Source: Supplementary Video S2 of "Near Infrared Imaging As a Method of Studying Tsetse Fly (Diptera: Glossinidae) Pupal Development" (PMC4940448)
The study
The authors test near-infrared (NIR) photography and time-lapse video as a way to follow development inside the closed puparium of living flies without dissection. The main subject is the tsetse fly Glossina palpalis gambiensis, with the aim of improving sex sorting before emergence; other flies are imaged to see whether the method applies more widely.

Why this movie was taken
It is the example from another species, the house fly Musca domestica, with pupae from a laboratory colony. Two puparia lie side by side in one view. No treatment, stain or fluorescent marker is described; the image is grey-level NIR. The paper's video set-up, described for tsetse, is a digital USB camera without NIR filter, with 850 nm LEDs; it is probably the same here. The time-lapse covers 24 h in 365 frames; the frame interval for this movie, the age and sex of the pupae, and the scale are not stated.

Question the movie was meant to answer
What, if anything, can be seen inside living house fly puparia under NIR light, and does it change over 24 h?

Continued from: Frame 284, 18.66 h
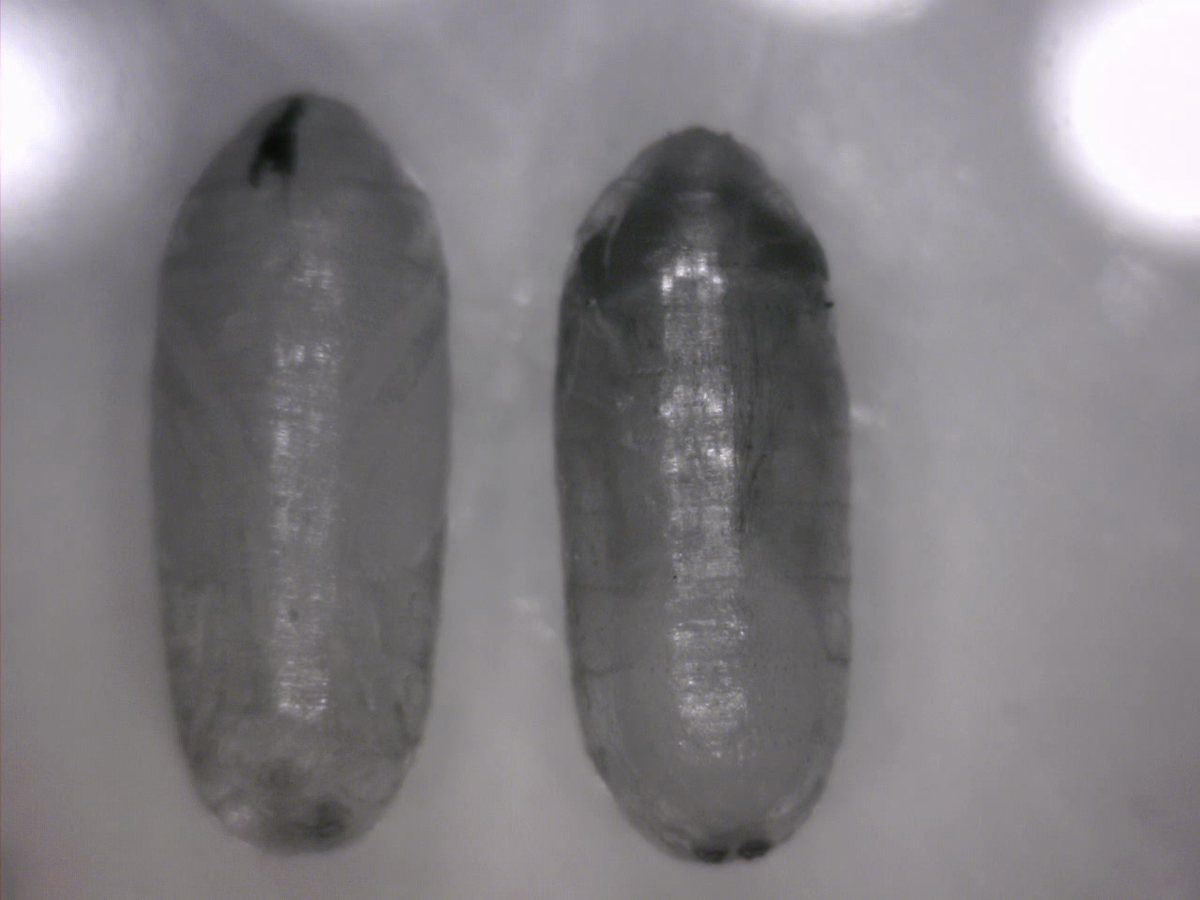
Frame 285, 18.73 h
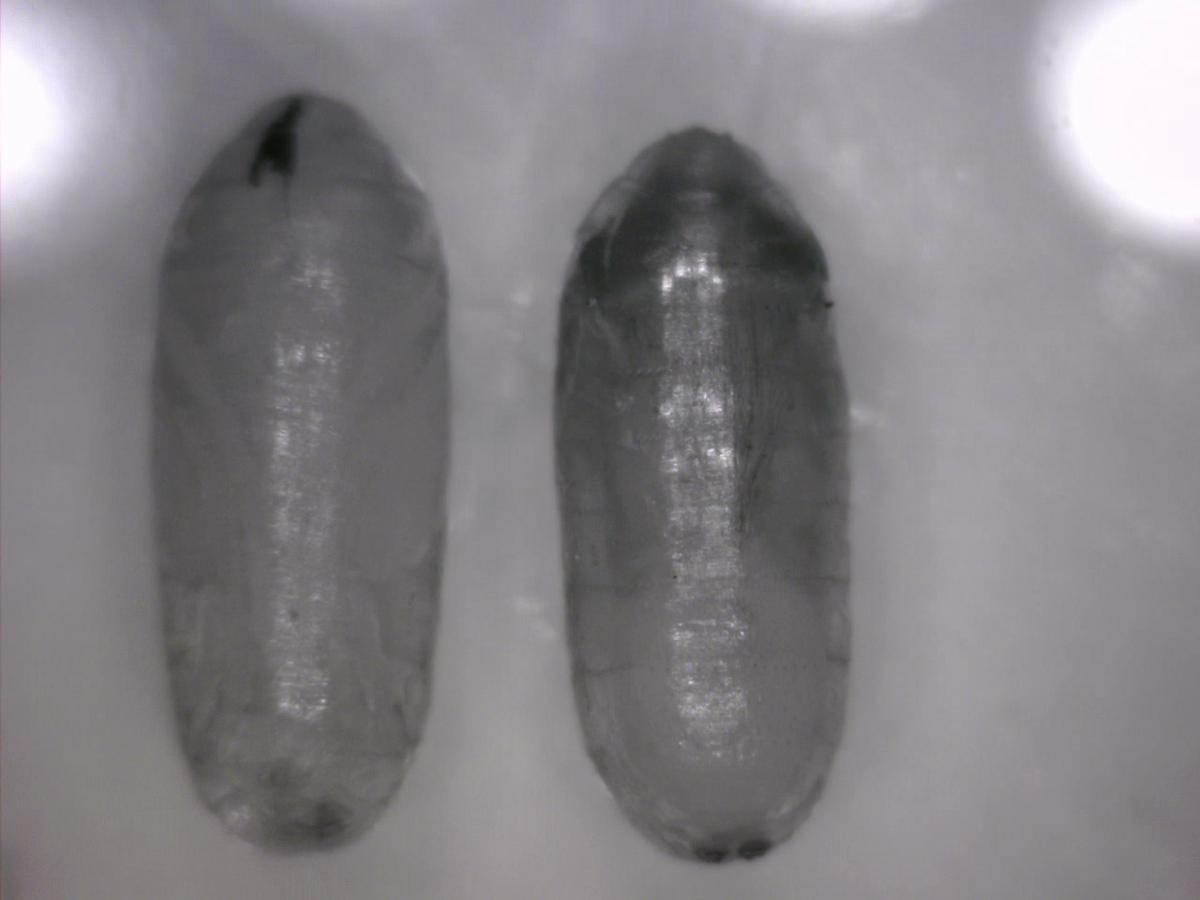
Neither fly visibly advances over these four minutes, which fits bristle and cuticle darkening that has built up over hours as phenoloxidase products accumulate. In the back-up animal, the dark head, the lengthwise thoracic strokes and the respiratory horns keep their places.

The rear of its thorax looks slightly more mottled against the pale abdomen, and small dark points behind the head are a little easier to see. The whole view, animals and background together, brightens by about 2-4% at this frame, so a change of camera exposure accounts for this; I report neither new pigment nor movement.

The row of dots across the abdomen persists without strengthening, so it is still either early abdominal bristles or larval spinules on the shell. The belly-up animal keeps its faint eye patches and its appendage sheaths unchanged.

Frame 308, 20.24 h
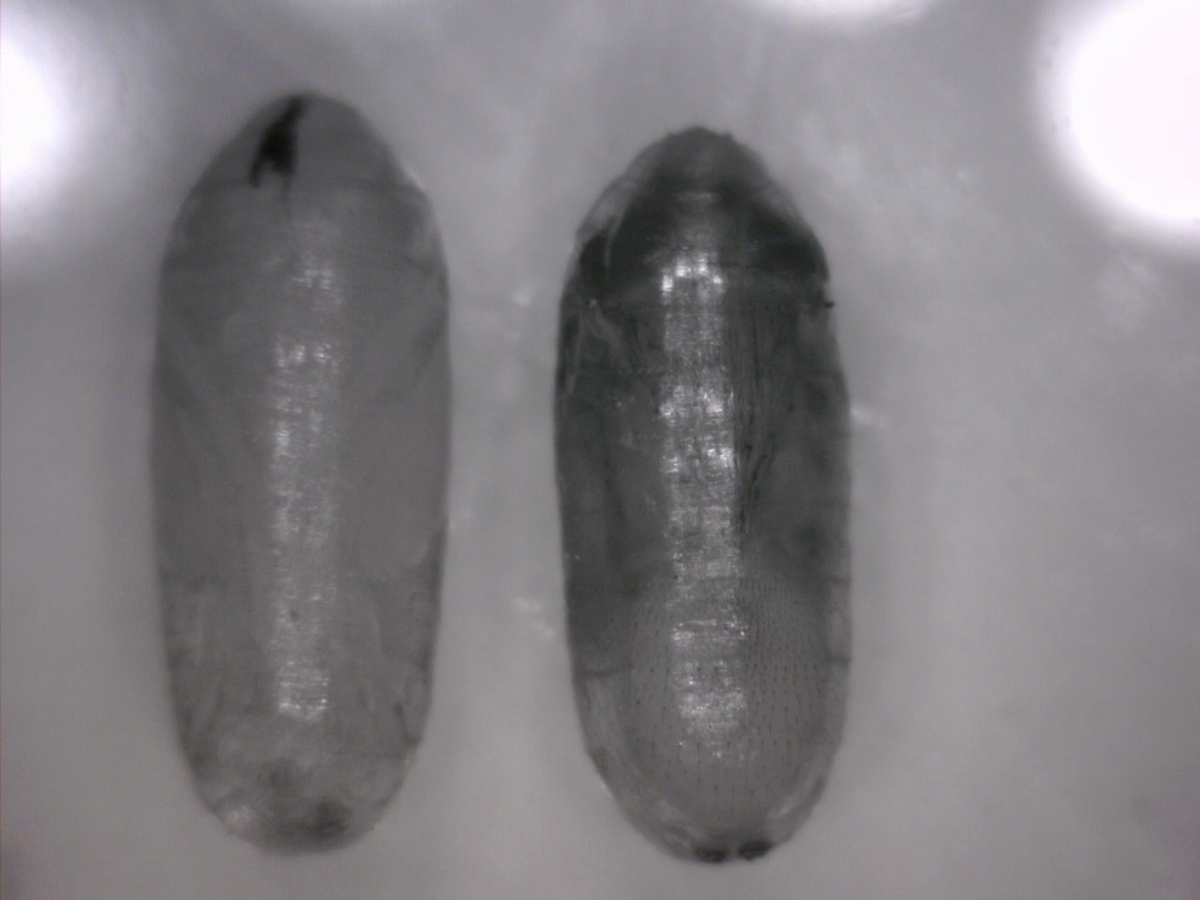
The back-up animal is now melanizing bristles across its abdomen, so the front-to-back wave has clearly passed from thorax to abdomen. From about 19 h, fine dots strengthen on either side of the earlier row, and by 20.24 h they form regular lines over most of the abdominal back, with longer strokes toward the rear. They darken in place, as expected if each bristle, already grown, is filling with melanin. This settles the doubtful row: dead larval spinules would not appear in ordered arrays within an hour or so, whereas adult bristles would. The spaces between them darken too, by about 15% against about 30% on the thorax, so either unresolved hairs or the cuticle itself also takes up some pigment.

The thorax deepens steadily, and from about 19 h darkness extends back along the flanks, leaving a rounded abdomen between. These flanks are probably folded wings, whose dense tiny hairs would darken together, though the sheaths cannot be resolved. On the more exposed flank, a diffuse dark patch at the rear of the thorax becomes distinguishable by 20.24 h; it may be a bristle cluster or a folded leg joint.

Such ordered progress makes a living, late pharate adult very likely. The belly-up animal shows no bristles, but its eye patches are now about 10% and 4% darker than at the start, so it is probably younger and developing more slowly behind its neighbour.

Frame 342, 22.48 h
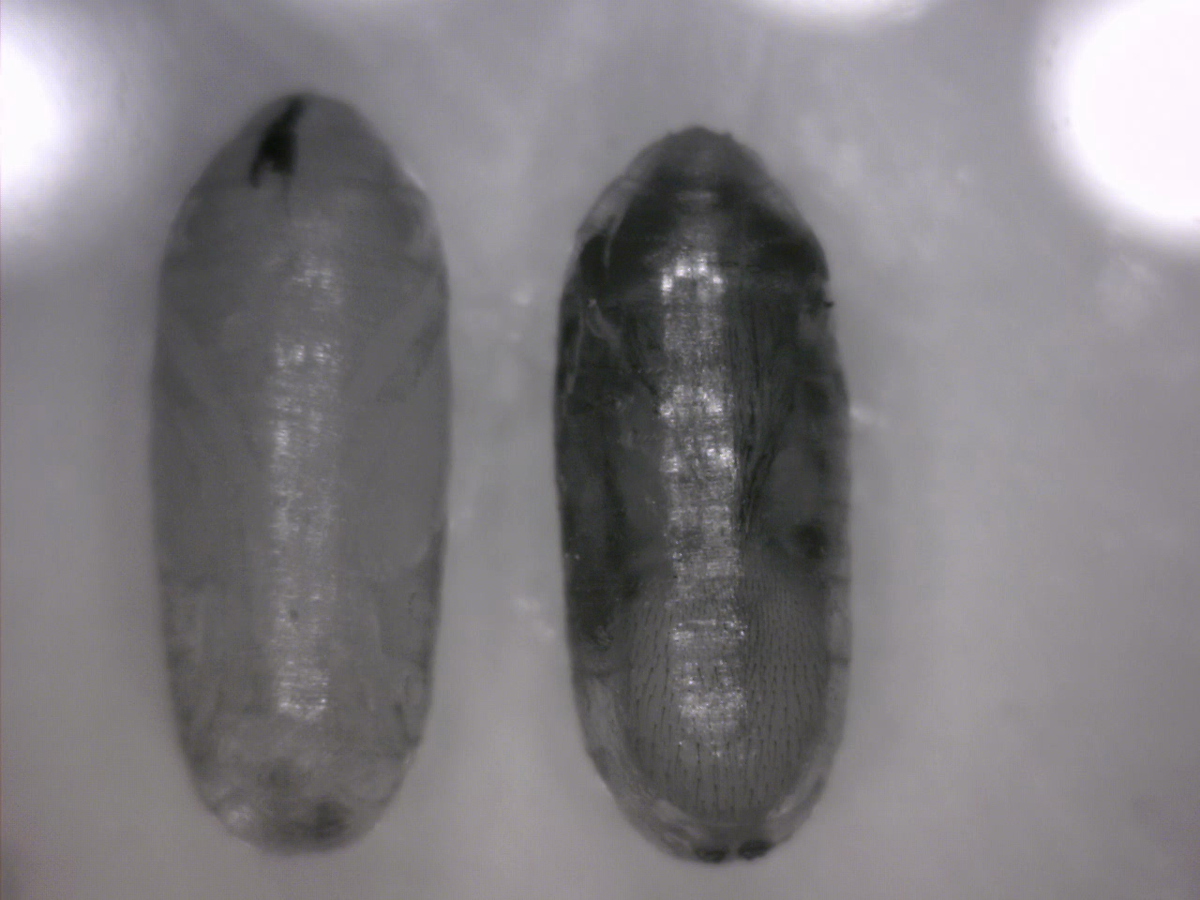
The back-up animal is now filling its abdominal bristles with melanin along their length, while the darkening that began on its thorax deepens. Marks that were mostly dots at 20.24 h lengthen and darken steadily into rearward-pointing strokes by about 21.4-22.5 h, without shifting. Each bristle had probably already grown, so pigment is revealing its shaft. The spaces between them go on darkening as well but stay paler than the bristles and the thorax; in flies generally, much of the body cuticle hardens and darkens only after emergence.

The flank beside the thorax darkens strongly on one side and ends in an uneven edge beside the front of the abdomen, which strengthens the folded-wing reading. On the other flank, the patch at the rear of the thorax deepens in place and gains a compact, rounded form. It may be a bristle cluster or a folded leg joint beneath the wing, but no outline identifies it.

The belly-up animal keeps its appendage sheaths unchanged and shows no bristles; its eye patches deepen slowly, to about 12% and 5%.

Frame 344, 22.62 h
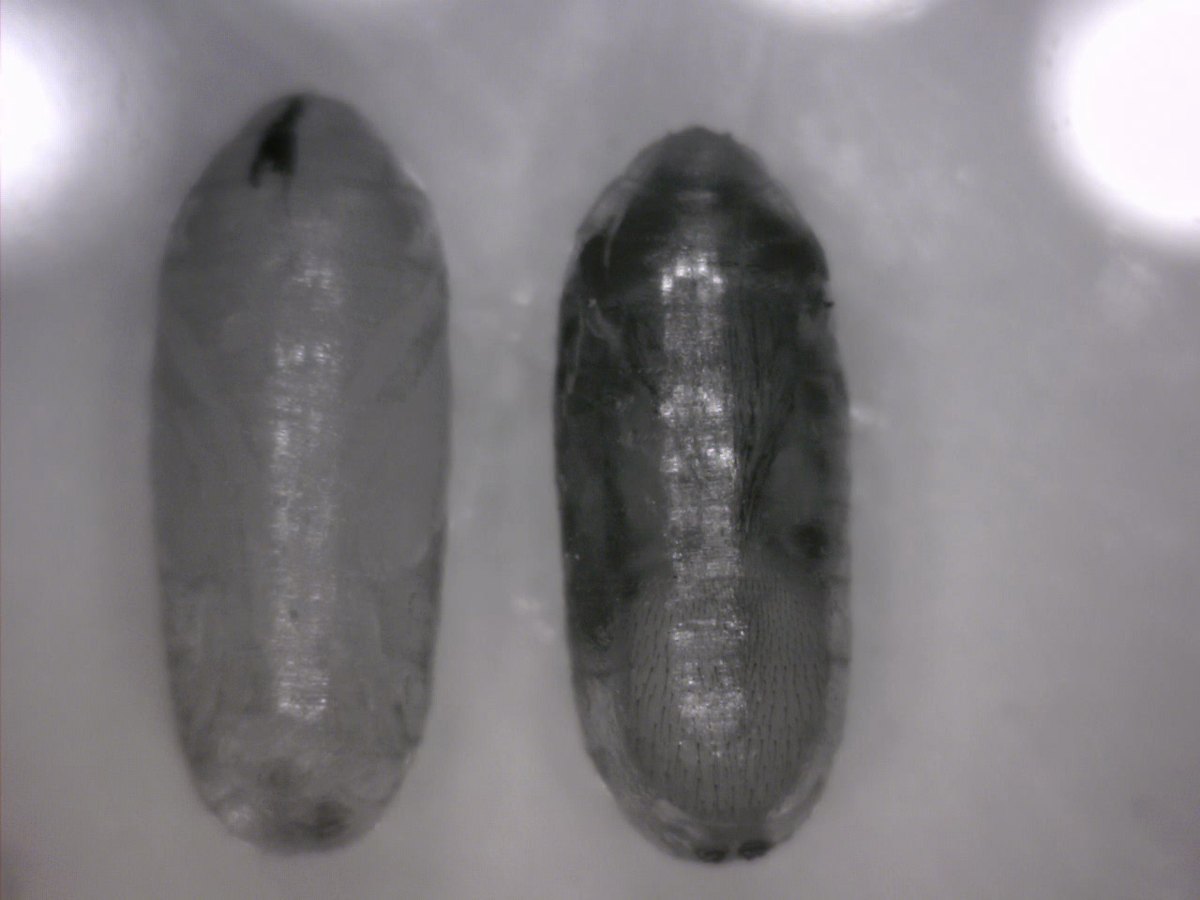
Neither fly visibly advances over these eight minutes. That fits melanin building up over hours: the abdominal strokes took about two hours to go from dots to clear shafts, so a few minutes should add too little to see. In the back-up animal, the abdominal bristles keep their spacing, length and rearward direction, and the dark wing-like flank still ends at the same uneven edge beside the front of the abdomen.

The diffuse patch at the rear of the thorax looks slightly more compact, but its position holds and the difference is too small to count as new pigment or a twitch of a folded leg. The abdomen also stays in place within its clear-rimmed shell, so there is no sign of the body pushing forward as it would at emergence. The belly-up animal keeps its eye patches and appendage sheaths unchanged.

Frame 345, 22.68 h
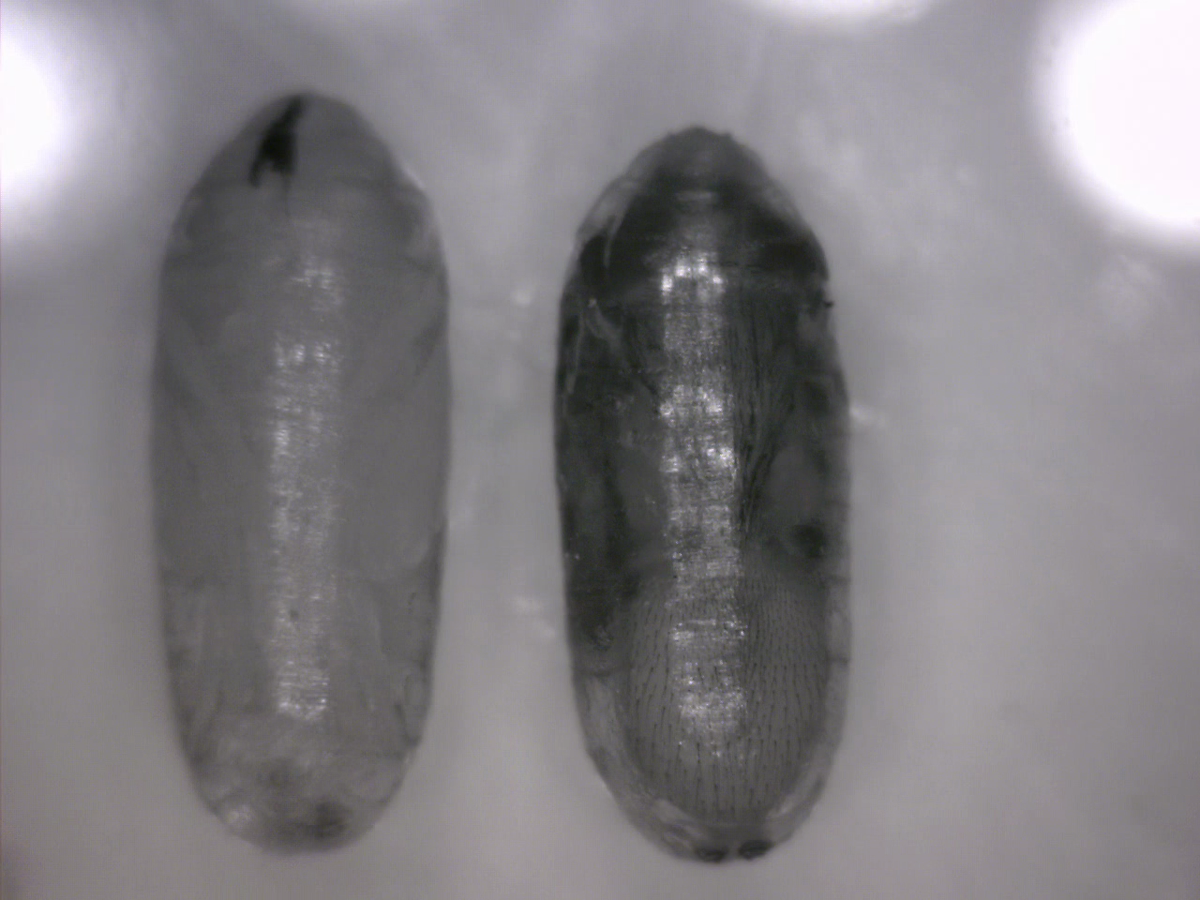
Neither fly visibly advances over these four minutes, as expected when melanin builds up over hours. In the back-up animal, the thoracic bristle rows, the abdominal bristles and the diffuse patch at the rear of the thorax keep their places. The respiratory horn on the exposed flank also holds its position against the shell. Animals and background brighten together by about 2-4% at this frame, so the camera exposure changed and no pigment was lost.

The stillness fits a pharate adult still finishing its cuticle inside the pupal skin, rather than one starting to push out of the puparium. It cannot rule out small twitches between frames, or internal activity such as heartbeat that is too fast for this sampling. The belly-up animal keeps its appendage sheaths, mouthhook remnant and faint eye patches, so it still appears to be at an earlier stage.

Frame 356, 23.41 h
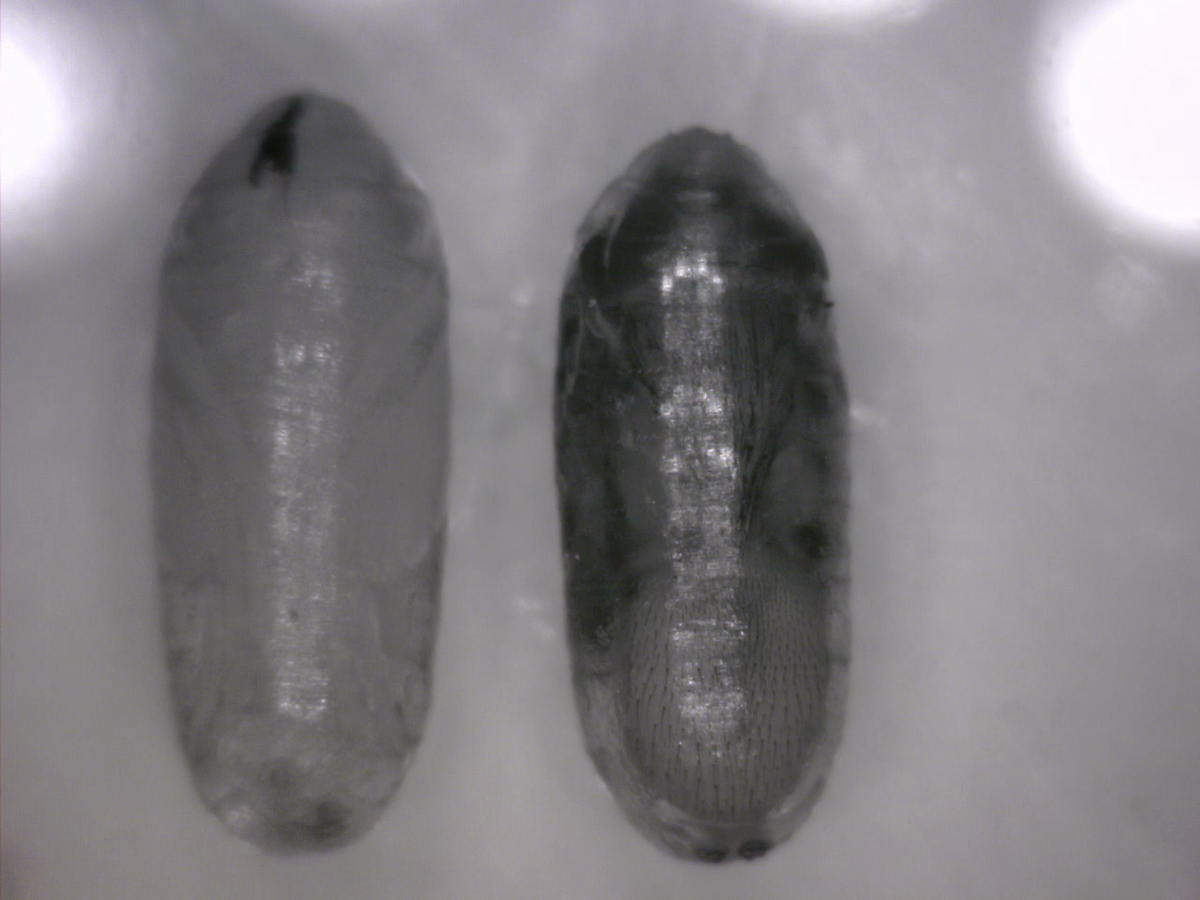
The back-up animal adds pigment more slowly over these 44 minutes, so its abdominal bristles may be leaving their fast darkening phase. The strokes that lengthened clearly between about 20 and 22.5 h now keep their length, spacing and rearward direction; their contrast still rises, but at roughly half to two-thirds of its earlier hourly gain. A slower supply of melanin precursors, or shafts already dark enough that more pigment hardly shows, would both explain this. The cuticle between them remains much paler than the thorax, as expected before emergence.

The patch at the rear of the thorax varies between compact and softer-edged without a trend in shape, so the slight compaction at 22.62 h was probably flicker. It stays in place, and the body does not advance within its shell.

The belly-up animal still shows its oblique appendage sheaths, faint eye patches and no bristles, which fits a younger fly.

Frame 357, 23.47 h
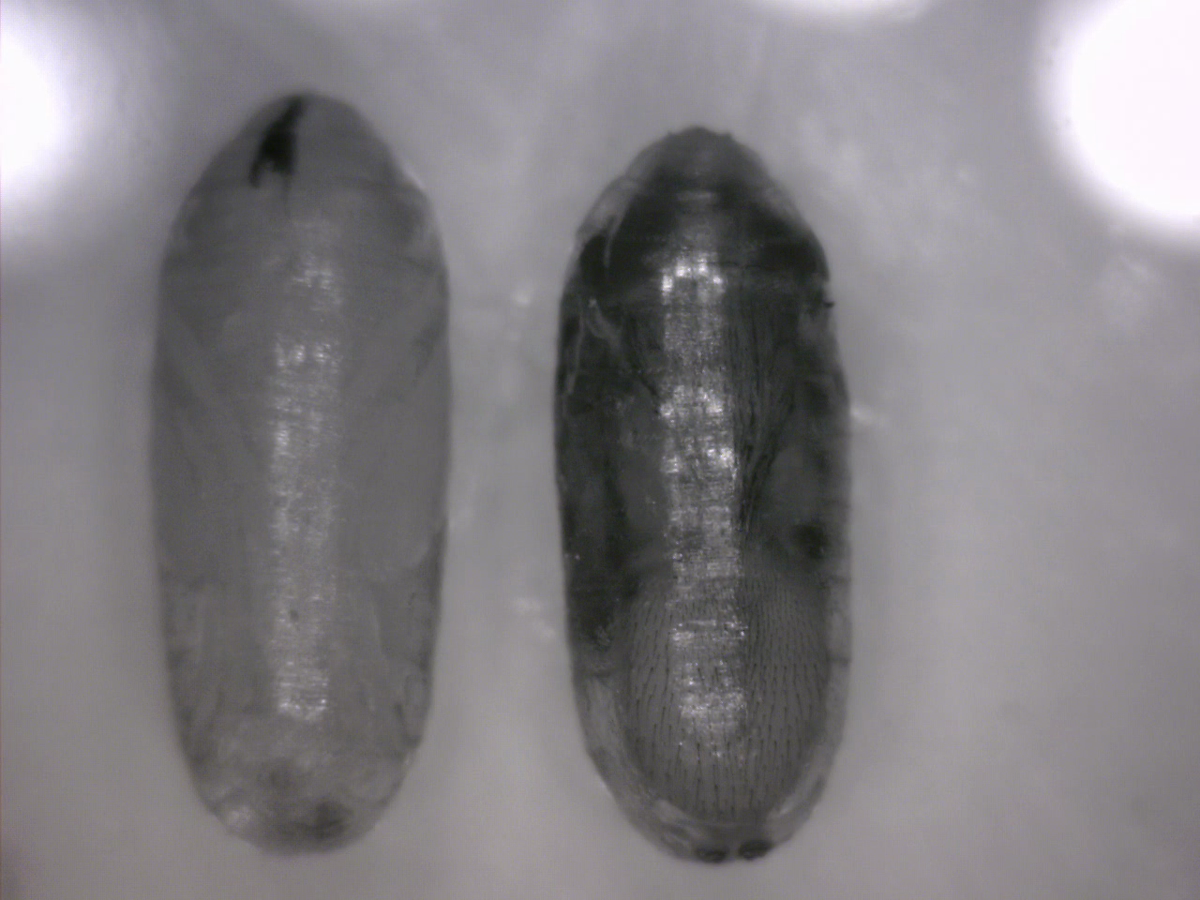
Neither fly visibly advances over these four minutes, which is consistent with the slowing of bristle darkening suggested at 23.41 h, but the interval is too short to test it. In the back-up animal, the long thoracic bristles, the abdominal bristle rows and the dark patch at the rear of the thorax all keep their places and darkness. The largest difference lies in the lamp glare outside the animals, so it carries no biology.

The small dark point on the exposed flank, just behind the dark head, stays fixed and projects slightly beyond the shell outline. That supports reading it as a pupal respiratory horn that has pierced the puparium, which would give the enclosed fly a route to outside air.

The body does not push forward, so there is no sign of emergence starting. The belly-up animal keeps its faint eye patches and appendage sheaths unchanged.

